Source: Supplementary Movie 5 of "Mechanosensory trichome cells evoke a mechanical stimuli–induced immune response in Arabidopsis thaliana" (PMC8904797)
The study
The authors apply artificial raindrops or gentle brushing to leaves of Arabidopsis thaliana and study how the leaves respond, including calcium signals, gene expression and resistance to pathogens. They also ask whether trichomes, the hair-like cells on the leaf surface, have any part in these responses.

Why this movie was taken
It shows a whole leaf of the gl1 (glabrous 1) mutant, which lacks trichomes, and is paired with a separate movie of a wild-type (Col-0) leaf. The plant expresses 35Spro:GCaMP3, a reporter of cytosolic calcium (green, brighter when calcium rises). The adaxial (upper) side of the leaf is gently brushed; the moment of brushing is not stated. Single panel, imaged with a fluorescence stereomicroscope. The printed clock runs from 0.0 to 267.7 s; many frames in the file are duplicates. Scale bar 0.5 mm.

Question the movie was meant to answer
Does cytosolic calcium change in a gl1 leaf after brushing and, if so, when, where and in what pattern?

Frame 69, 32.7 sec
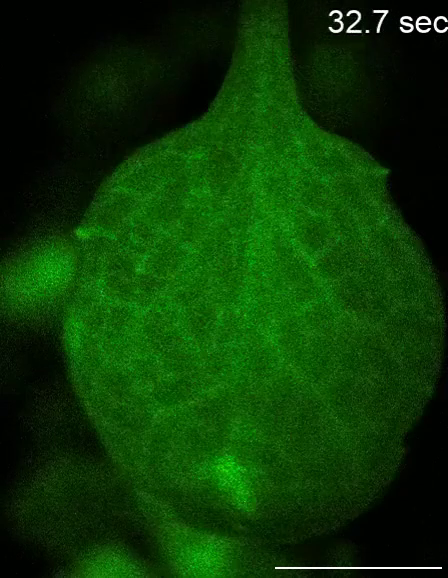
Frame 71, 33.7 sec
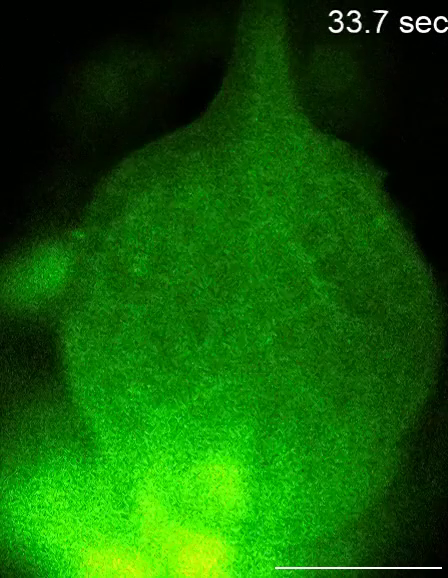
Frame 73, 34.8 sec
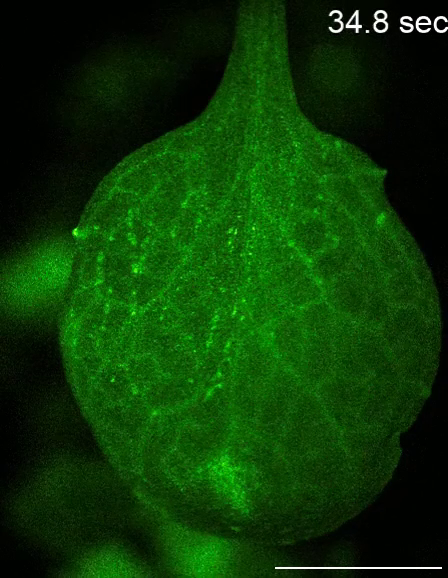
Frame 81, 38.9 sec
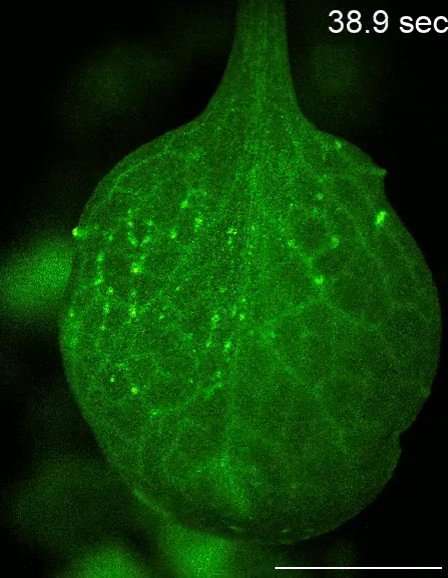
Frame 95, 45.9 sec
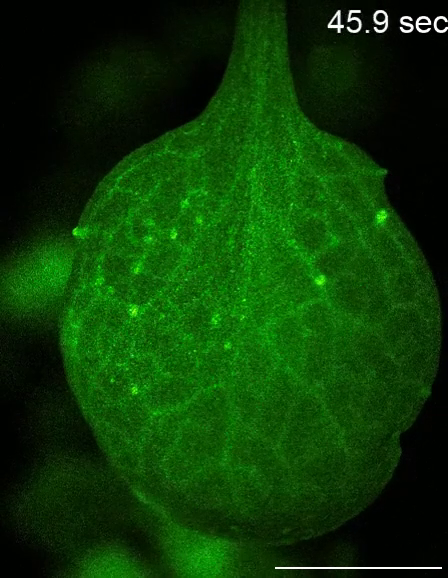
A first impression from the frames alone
Scattered single-cell responses lie in short tip-to-base rows in a blade without trichomes. Seen: discrete points about 15-20 µm across brighten by about 4 s after contact, in rows parallel to the long axis, while tissue between them does not rise. The other distal quadrant stays almost silent. Inference: the rows are probably bristle tracks, but only a few cells along each track respond, so either contact is sparse or a special small cell type, such as guard-cell pairs, has a lower touch threshold. If it is a cell type, the leaf has a touch-sensing population other than trichomes.

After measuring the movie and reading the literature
Brushed hairless leaf lights up in spots
In one hairless Arabidopsis leaf, brushing was followed by 78 small spots of raised calcium that half faded within about 13 seconds, and similar early spots in two brushed normal leaves suggest, without proving it, that they mark places the bristles touched rather than a special touch-sensing cell type.

What cannot be tested comes first. The movies do not show where the bristles touched, which cells responded, or what cross-brushing would do. Only one gl1 leaf is available. Cause is therefore inferred.

What is seen is clear. In that hairless leaf, 78 discrete spots stand out just after brushing, against 0 in a quiet window analysed in the same way. Tissue a few pixels away stays flat, and half-decay comes at a median of 13 s after contact. The right distal quarter has 2 spots, the left 28. The first reader was right on these points. Onset is unknown, because brush glare and blur hide the leaf until 34.8 s.

The rows are weaker than claimed. Close neighbours tend to align with the leaf (30 and 63 pairs, p 0.02 and 0.01), but not at 25 or 30 px, and correction for four distances leaves a borderline result. The same statistic is null in Col-0 Movie 4 and borderline at one of three distances in Movie 1. Quiet Col-0 frames also have some along-leaf autocorrelation, and the matching gl1 control was not run. Spots may widen a little: the stack does, but only 2 of 3 single spots examined did.

'Single-cell' is also unsafe. The size depends on a 0.5 mm bar that conflicts with Movie 1, but my scale comparison is itself rough, since Movies 1 and 2 disagree about twofold.

I favour local contact responses of the leaf surface, at about 0.7. The general method brushes along the main vein, uneven contact would explain the silent half, and early spots also occur in 2 of 2 brushed Col-0 movies. In Movie 1, 242 of 371 detections lie away from detected bright trichomes, without a chance comparison. Against a purely random bristle pattern, spots lie nearer vein ridges than nearby positions do (72 spots); relief, reporter level or cell type could each do this. A special touch-sensing cell is not needed, but is not excluded.

The paper already prints the spots in Fig. 5a and plots a reduced, non-zero gl1 signal in Fig. 5b. The passages returned do not discuss the spots. Two supplementary images, of the brushing method and reporter level, were read only as legends. A weakened gl1 touch signal was reported again in 2023, and touch-induced calcium is long known. What remains new is modest: in one gl1 leaf, a brief, spotty response persists without trichomes. Cross-brushing with one calibrated bristle under cell-resolved imaging would decide the cause.

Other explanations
(1) A special small touch-sensing cell type such as guard-cell pairs: about 0.08. For: discrete spots with silent gaps. Against: uneven by leaf half and possible larger size. Not excluded: blur makes FWHM an upper bound and no cell is identified.
(2) Vein-associated or raised tissue contacts bristles more, responds more, or carries brighter reporter: about 0.3 as a contributing factor, overlapping with the main reading. For: vein-ridge rank at spots 0.78 against 0.66 (SD 0.03) for nearby jittered positions in late frames, and 0.74 against 0.65 (SD 0.03) before brushing, 72 spots. Against: spots off veins are visible; the ridge filter may respond to grain.
(3) Small bristle wounds: about 0.1. For: tip patch and one spot that is bright late. Against: median half-decay of 13 s. Damage was not assayed.
(4) Shift, focus, debris or scaling artefact: under 0.03. The leaf shifts about 28 px at brushing, but the baseline is taken after the shift; spots rise and fall in place, and the quiet control gives 0.

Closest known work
Nearest opened: PMC8904797 (source; passages and Figs 4, 5). Same leaf and spots in Fig. 5a and a residual gl1 mean in Fig. 5b. Left as new: only the count, timing, left-right asymmetry and weak alignment of the spots, and their likeness to early spots in Col-0.
PMC10511701 (opened, passages): touch-induced calcium starts in trichomes and is compromised in gl1 with UBQ10pro::GCaMP3. Differs: leaf-tip touch and position averages; no focal non-trichome spots in the passages read.
PMC2435237 (opened, passages): mechanical stimulation of Arabidopsis epidermal cells reorganises their contents; cites touch-induced calcium (Knight 1991). Differs: no brushing calcium imaging in the passages read.
Leads not opened: a report from memory that pavement cells respond to touch and release, not returned by my search; Zhou et al. 2017, cited in the peer review.

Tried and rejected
First detector (difference of Gaussians): 95 positive, 74 negative and 6 quiet-window peaks; replaced by a median-background map. With that set the axis bias was again present at 20 px and absent at 30 and 45 px (p 0.52, 0.77). Onset timing from frames 68-71 failed. Pre-brush registration was poor (error about 0.18), so the baseline is post-brush. A first vein test on frames 119-160 might hold residual spot signal; repeated on late and pre-brush frames, same direction.
Scale: automated disc radii about 30 s after brushing are 4.7 px in Movie 1 (93 um, 42 discs) and 4.8 px in Movie 4 (16 um by its bar, 47 discs), suggesting the 0.5 mm bar is several-fold off; if the same holds for Movie 5, spots would be about 65-100 um. Against relying on this: Movie 4 radii hardly grow (4.2 to 4.8 px over 25 s), discs mix trichome and other sites, leaf age may differ, and Movies 1 and 2 themselves disagree (93 against roughly 166-190 um at nearby or earlier times). I keep only that the size is unsafe.

